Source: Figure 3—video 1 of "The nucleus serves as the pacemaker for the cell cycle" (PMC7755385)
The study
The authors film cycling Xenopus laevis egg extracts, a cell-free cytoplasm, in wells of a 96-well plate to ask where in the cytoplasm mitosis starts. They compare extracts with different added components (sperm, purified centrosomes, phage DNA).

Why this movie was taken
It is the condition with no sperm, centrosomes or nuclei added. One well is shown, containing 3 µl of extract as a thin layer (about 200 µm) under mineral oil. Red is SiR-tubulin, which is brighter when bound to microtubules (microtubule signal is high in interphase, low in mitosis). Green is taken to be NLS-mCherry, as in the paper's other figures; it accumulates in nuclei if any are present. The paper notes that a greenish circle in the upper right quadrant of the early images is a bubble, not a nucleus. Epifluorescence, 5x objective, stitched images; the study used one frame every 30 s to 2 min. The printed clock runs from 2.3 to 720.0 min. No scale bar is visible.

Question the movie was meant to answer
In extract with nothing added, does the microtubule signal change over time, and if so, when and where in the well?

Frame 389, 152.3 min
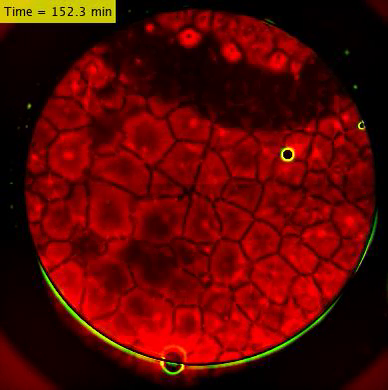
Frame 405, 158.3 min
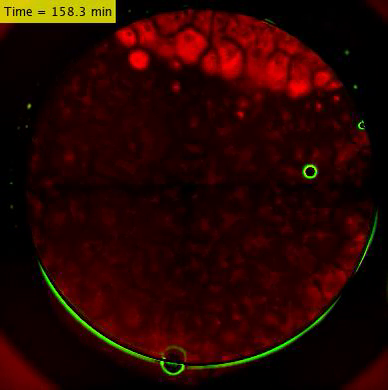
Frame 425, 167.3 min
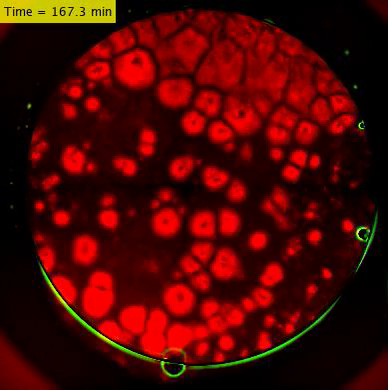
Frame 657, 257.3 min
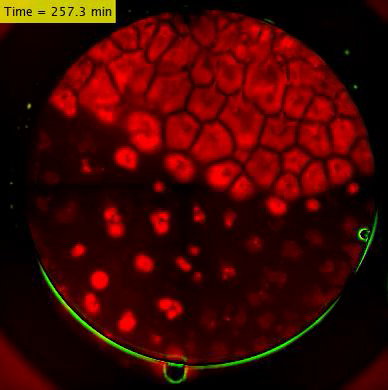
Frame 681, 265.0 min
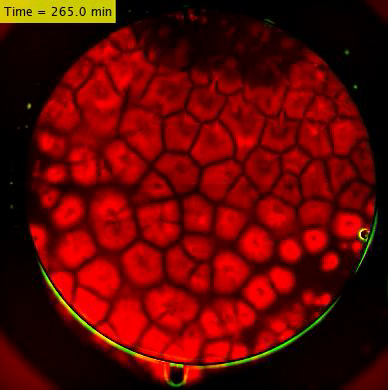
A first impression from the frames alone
The nucleus-free pacemaker moves along the rim and narrows from a broad sector to a compact, rounded source. Seen: early waves (145, 187, 227 min) start from a broad rim stretch and form slanted bands. From 265-313 min the first dark area has shifted along the rim, and at 367-372 and 432 min it is compact and rounded, among large territories beside the tiny-territory belt. Inference: the pacemaker is emergent and competitive rather than a fixed particle or rim defect. A moving source also weakens a static thermal gradient as the sole cause.

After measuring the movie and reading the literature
Mitosis starting point switches between two rim sites
In one well of nucleus-free frog egg cytoplasm, mitosis started at two separate spots on the rim; one led mitoses 2-5 and the other led from mitosis 6, and in mitoses 8-9 the earliest point lay slightly inside the rim, which together looked like one source that slid and shrank.

Egg cytoplasm without nuclei still cycles, and some place must enter mitosis first. The first reader saw that place slide along the rim and shrink. What speaks against a general claim comes first: this is one switch in one well, the one comparable nucleus-free movie shows neither a switch nor a retreat, and no test of cause could be run.

The broad early source is two sources. In 4 of 4 mitoses from the second to the fifth, the rim has two separate early points, at 12:00 and 1:00, with later cytoplasm between them. The paper reports both and marks them in Figure 3A. The 1:00 site leads by 4-6 min at the rim, so the merged front slants. In 4 of 4 mitoses from the sixth to the ninth the 12:00 site is earlier, by 3-4 min. The leader jumps about 28 degrees in one cycle, then creeps 8 degrees back. The paper's figure stops at the fifth mitosis.

The change accompanies unequal slowing: from the fifth to the sixth mitosis the 1:00 cycle lengthens from 36.6 to 49.5 min and the 12:00 cycle from 37.1 to 43.7, while the far side barely changes. I infer that the 1:00 site slowed by itself, since it fired too soon after its neighbour for a wave to have arrived. This is weak: in the sixth mitosis its own minimum is only 0.6 min deep, less than the frame spacing.

The compact shape follows from geometry. At matched area the aspect ratio is about 3.4 with two rim sources, 1.9 with one, and 1.1 in the ninth mitosis. Then the earliest ring lies inside the rim in 6 of 6 sectors, by 4-6 min; in the eighth it is also 6 of 6, but by only 1-2 min. Why the rim lags is untested. Tiny territories fill it at this time, but the other nucleus-free well has fine compartments and keeps its source on the rim in 77 of 80 sector-events. Slow inward flow may contribute.

That well also bears on the first reader's conclusions. Its leader lies at 4-16 degrees, nearly the same clock position, and shifts gradually, so a shared outside cause is not weakened, and gradual movement can occur elsewhere. Local rim features are not excluded either, because each site was nearly stationary.

Competition won by the fastest patch is discussed for mitotic waves by Nolet et al.. What remains is a modest, single-well case of a known kind.

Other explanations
1. One source sliding along the rim: against, two minima 24-28 deg apart in 4 of 4 mitoses M2-M5 and a one-cycle jump of about 28 deg in the leader. For, a small slide of 8 deg after M6, and a gradual 12 deg shift of the leader in Figure 4-video 2. As the main account of the M5-M6 change: 0.07.
2. External fixed cause (temperature gradient, dispensing point, layer thickness, plate orientation) sets where the sites are: for, the other nucleus-free well leads at nearly the same clock position, 4-16 deg, in 16 of 16 events, and its leader shifts in the same sense. Against, Figure 2-figure supplement 1 has an edge source near 11:00 and other movies differ. Two wells cannot decide; contributor 0.4. The first reader's claim that motion weakens this is not supported; a drifting gradient could even move the balance between the sites.
3. Tiny-territory belt slows the rim: for, it forms at about that time and texture at B falls from 7.5 to 4.7 px between M5 and M6; against, A was already at 4.2 px and kept pacing, and Figure 4-video 2 has fine compartments with a source that stays on the rim. 0.2.
4. Inward flow carries the source: tracked shifts at A are 0 to +5 px inward per interphase segment, mitoses untracked; contributor to the retreat 0.3.
5. Artefact of seam, drift or threshold: 0.05 for the switch, 0.25 for the retreat, since M7-M8 delays are near frame spacing and rim optics could blunt onset.

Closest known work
Nearest: PMC7755385 (the source, opened in passages): same two sites in the same well to M5. PMC7314552 (Nolet et al. 2020, opened in passages): pacemakers at boundary or interior compete and the fastest entrains the rest (citing Kuramoto 1984), but nuclei-based, in tubes, with position set by system size; no change of leader between rim sites in the passages read. PMC11237086 and PMC12516129: abstract only, other questions. Gelens et al. 2014, cited by the source, was not found. Left as new: only the late exchange of leader (1 event in 1 well) and the off-rim earliest point (M8-M9 of that well).

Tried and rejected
Per-pixel cycle numbering failed at compartment centres; replaced by nearest-reference assignment. Comparing the minimum at B with the median between sites was biased towards finding a saddle; replaced by narrow-sector profiles, which removed the claim of two minima in M6. Radial texture did not locate the belt edge; tangential texture did not separate A from B. Pattern tracking was weak in places, quality down to 0.45. The first angle table for Figure 4-video 2 picked wrong events in 4 rows; replaced by chained sectors, where the last of 17 events, near extract arrest, is off-rim and was left out.

